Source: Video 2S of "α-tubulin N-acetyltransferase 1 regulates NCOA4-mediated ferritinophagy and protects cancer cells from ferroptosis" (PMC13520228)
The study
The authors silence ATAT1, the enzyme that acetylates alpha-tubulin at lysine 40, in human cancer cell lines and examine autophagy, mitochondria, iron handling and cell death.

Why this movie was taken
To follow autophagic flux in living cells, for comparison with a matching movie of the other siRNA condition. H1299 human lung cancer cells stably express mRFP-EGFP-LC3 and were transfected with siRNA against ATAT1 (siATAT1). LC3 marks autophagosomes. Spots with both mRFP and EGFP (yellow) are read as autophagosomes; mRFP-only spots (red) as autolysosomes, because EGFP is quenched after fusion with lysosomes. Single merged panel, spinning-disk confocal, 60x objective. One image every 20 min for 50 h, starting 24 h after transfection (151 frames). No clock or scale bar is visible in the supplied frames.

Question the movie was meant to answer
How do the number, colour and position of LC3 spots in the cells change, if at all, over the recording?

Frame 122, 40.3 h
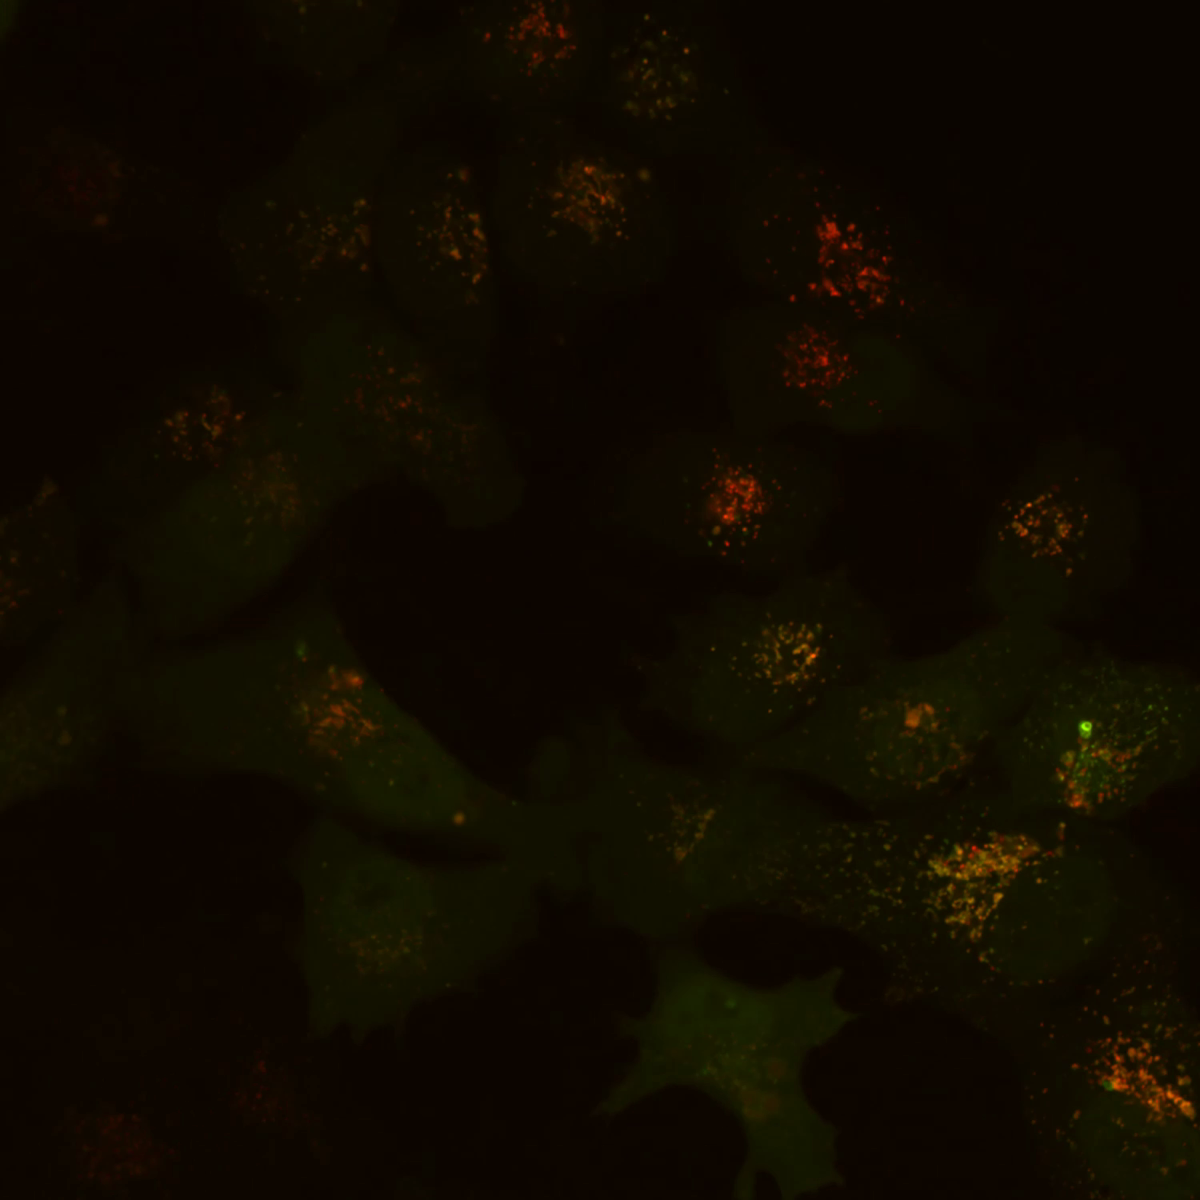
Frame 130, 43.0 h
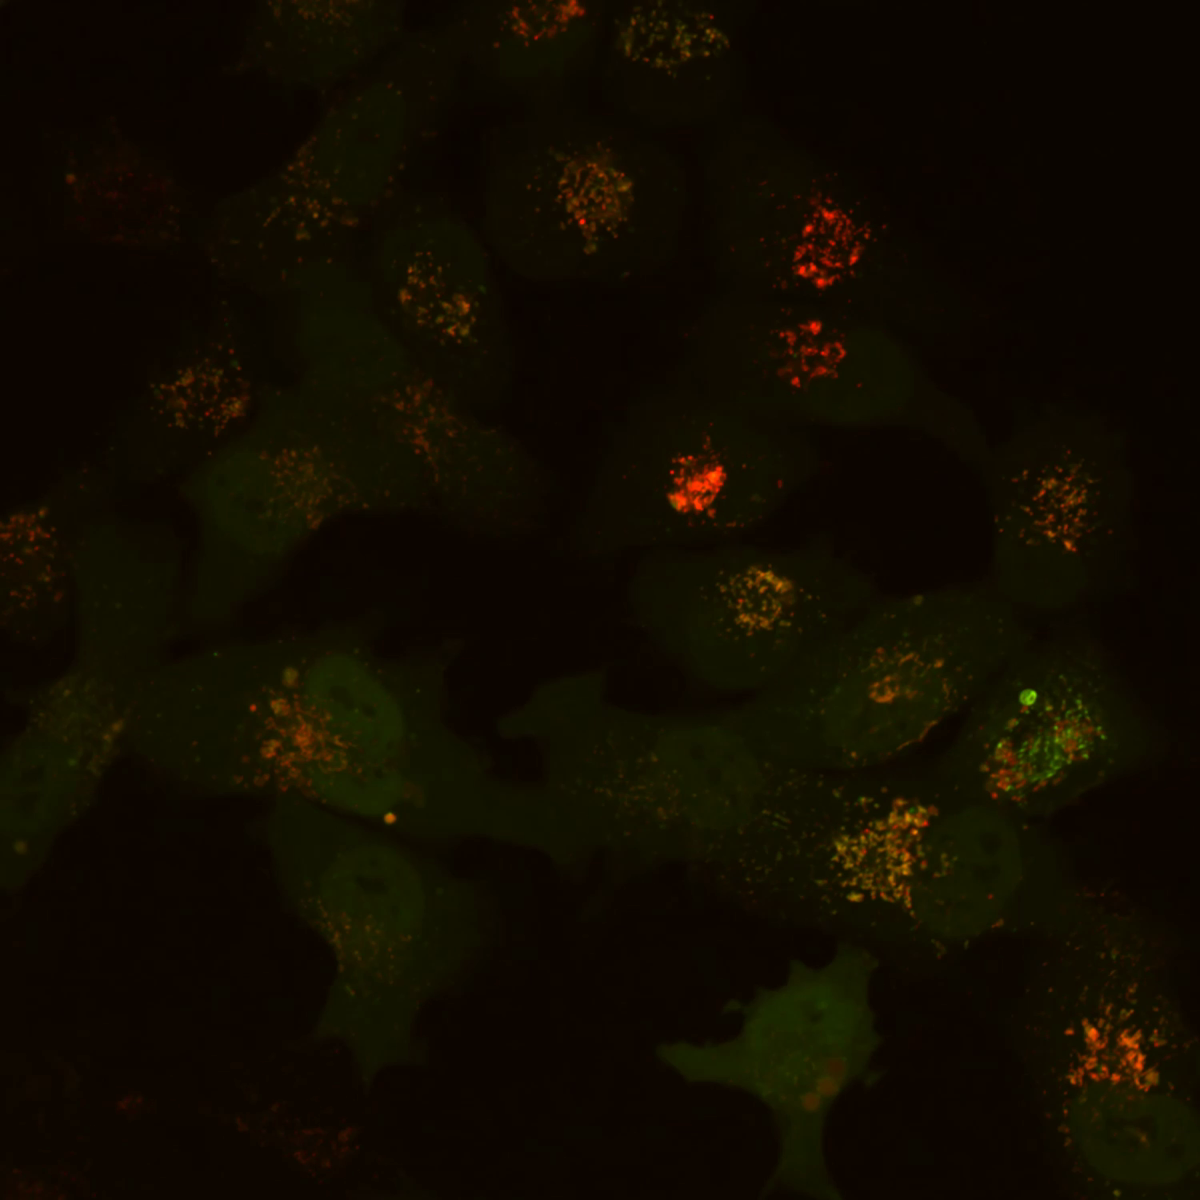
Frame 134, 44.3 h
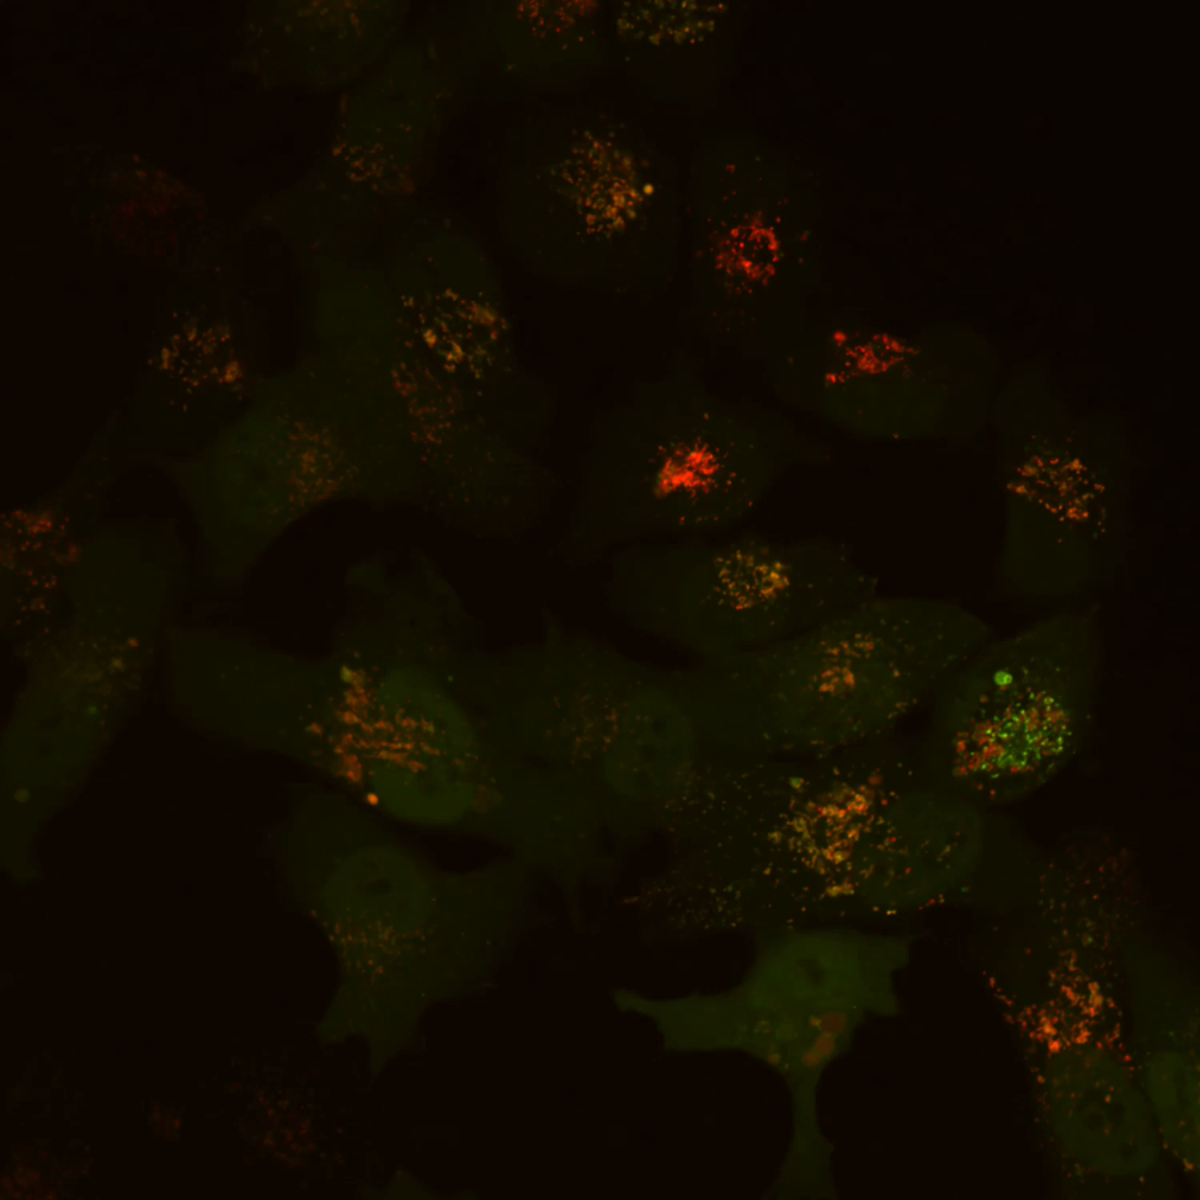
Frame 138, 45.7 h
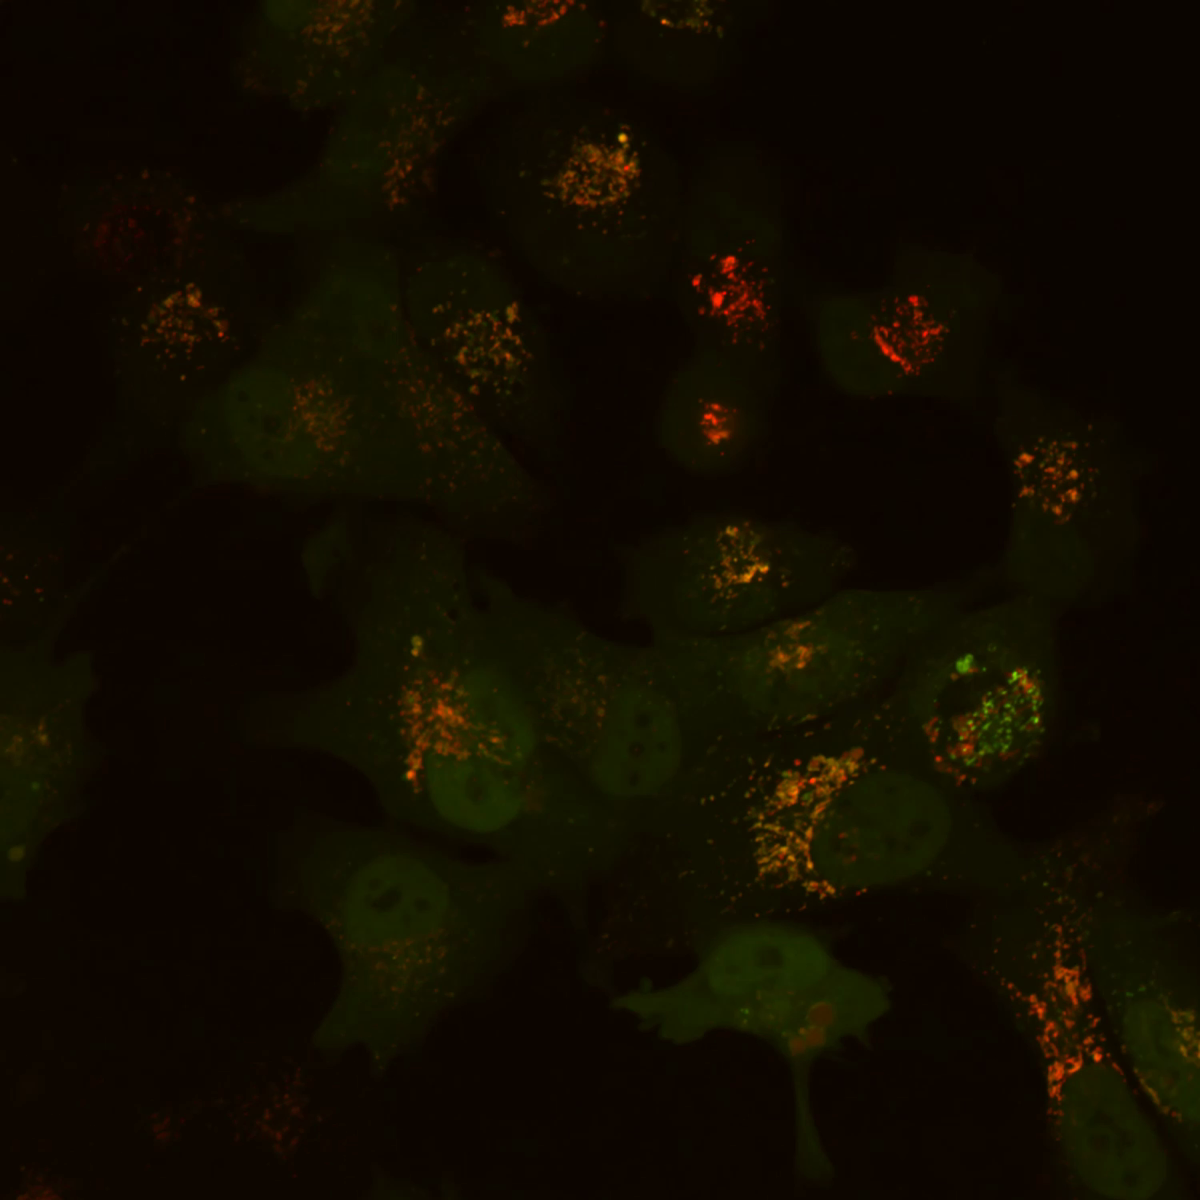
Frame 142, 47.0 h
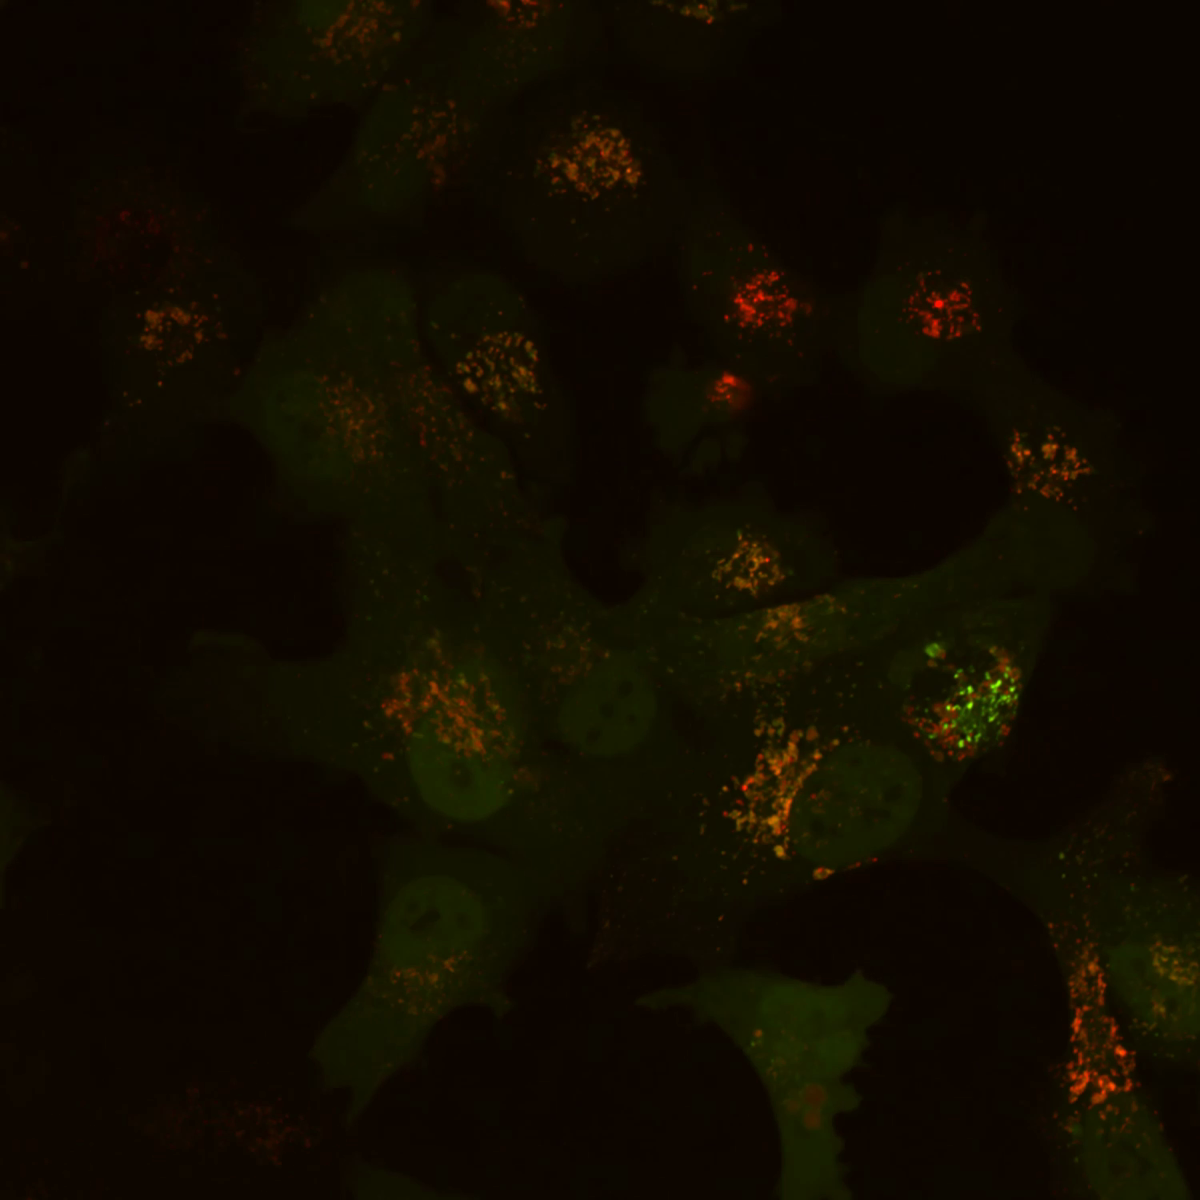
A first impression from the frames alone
One cell keeps EGFP-rich LC3 spots inside an mRFP-rich fringe, plus a ring-like EGFP-dominant body. Most clusters share one colour, but this cell keeps two LC3 populations for about 11 h. EGFP-rich spots increase and collect centrally while mRFP-rich spots lie around them, and a separate hollow-looking body sits apart. Lysosomes that still quench EGFP coexist with LC3 compartments that do not acidify, which argues against loss of acidity across the cell. Possible explanations are LC3 conjugated to single-membrane vacuoles or damaged endolysosomes, an engulfed body, a fusion-incompetent subset, or a burst of new autophagosomes. The central position of the non-acidic spots is notable because central delivery normally favours fusion.

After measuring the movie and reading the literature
One cell sorts neutral LC3 spots inside acidic ones
For about ten hours one cell holds LC3 spots that still glow green (apparently not acidic) together with red (apparently acidic) ones, and in the last four hours the green ones lie inside the red ones, an arrangement already described in other cells.

The reporter fuses LC3 to an acid-sensitive green and an acid-resistant red protein. One cell enters from the right edge with an orange-red cluster and almost no green spots. From frame 118 green spots rise from 10 to about 50 in four hours, while red spots stay at about 12-30 with little change in brightness. The colours then form two clear groups. The first reader was right about the two populations. It is not saturation, repeated frames or an overlapping cell.

Several details need narrowing. The arrangement, green inside red, is clear only at the end: 13 of 13 frames from f139, 12 of them significant with two different spot detectors. Before f128 there is no consistent layout, and in between it is a trend. All these frames come from one cell. The separate body is mostly filled until about f132 and ring-like only late; similar green bodies appear in the control film.

The cell is also less special than it looked. My first census found no mixed clusters in the siNEG film. A detector that ignores nuclei finds mixed clusters in both films, with counts that depend on threshold: 23 of 205 in the main film and 1 of 41 in siNEG at the strictest setting, 17 of 161 in siNEG at a lower one. Spot brightness differs between films, so I draw no conclusion about ATAT1.

The green spots have about the green-to-red ratio of diffuse reporter in the cytosol, as expected for LC3 that is not in an acidic space. The persistent red spots speak against loss of acidity across the cell; a different, dying cell turns green throughout. The simplest account is a wave of new autophagosomes gathering among older autolysosomes before they fuse or acidify. A second mixed cell supports this: its green spots fall from 37 of 56 to 1 of 42. In the target the mixture lasts about ten hours and the film ends before it resolves. Origin at the periphery is visible by eye but significant in only one frame. LC3 on single membranes cannot be excluded, and no marker was imaged.

Neutral LC3 vesicles in the centre with acidic ones outside were already reported with an RFP-GFP LC3 reporter (PMC8732932), and unfused autophagosomes gather centrally in fly cells (PMC12563567). The source paper reports slowed flux and scores whole cells as red or yellow; its Figure 1 could not be opened. What is left is one time-resolved example of a known arrangement.

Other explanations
1. LC3 on single membranes or damaged endolysosomes (CASM), about 15%. For: short rods or rings, an LC3-poor dark patch, green spots grow; LC3 on the cytosolic face would also be unquenched, so colour cannot exclude it. Against: the red pool is not lost and green spots start small and dim.
2. Specific fusion failure in this cell, about 10%. For: green pool persists to the end. Against: no test; mixture in the other cell lasted about 7 h, this one about 10 h and is cut off.
3. Engulfed debris, aggregate or vacuole explaining the separate body only: cannot tell; similar green bodies occur in siNEG.
4. Overlapping second cell, about 2%: one outline.
5. Pre-death loss of acidity: another cell turns green in all spots and cytosol and collapses (f76-106); here red spots persist and no collapse by f151.
6. Imaging artefact, about 2%.

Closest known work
Nearest: PMC8732932 (opened). RFP-GFP LC3 in HEK293T cells and astrocytes: neutral LC3 vesicles in the centre, acidic ones peripheral and moving outward. Same layout. What is left: the layout building up over hours in one H1299 cell from a state without it.
PMC12563567 (opened): with fusion blocked in fly fat cells, unfused autophagosomes gather at the perinuclear organising centre by dynein. Same: central position does not ensure fusion. Differs: genetic block, fly.
PMC8119952 (opened): ATAT1 knockdown in MEFs gives random autophagosome distribution and impaired flux. Differs: predicts scatter, here they gather.
PMC12143387 (opened): Syntaxin17 loss locks autophagosomes and lysosomes in clusters; fly, genetic.
PMC8514493 (opened): lysosomes cluster round single autophagosomes before fusion; smaller scale.
PMC10561555 (abstract only): LC3 on damaged lysosomes; rival mechanism.

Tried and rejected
'Only this cell is mixed': rejected, several clusters in the main movie and some in siNEG are. 'Mixture absent in siNEG': my first census (0 clusters) did not survive a better spot detector. 'Green starts at the periphery': weakened to one significant frame. 'Green core for all 11 h': rejected, clear only from f139. 'Hollow body throughout': rejected. Saturation, repeated frames, overlap: rejected. Automatic measurement of the dark patch failed.

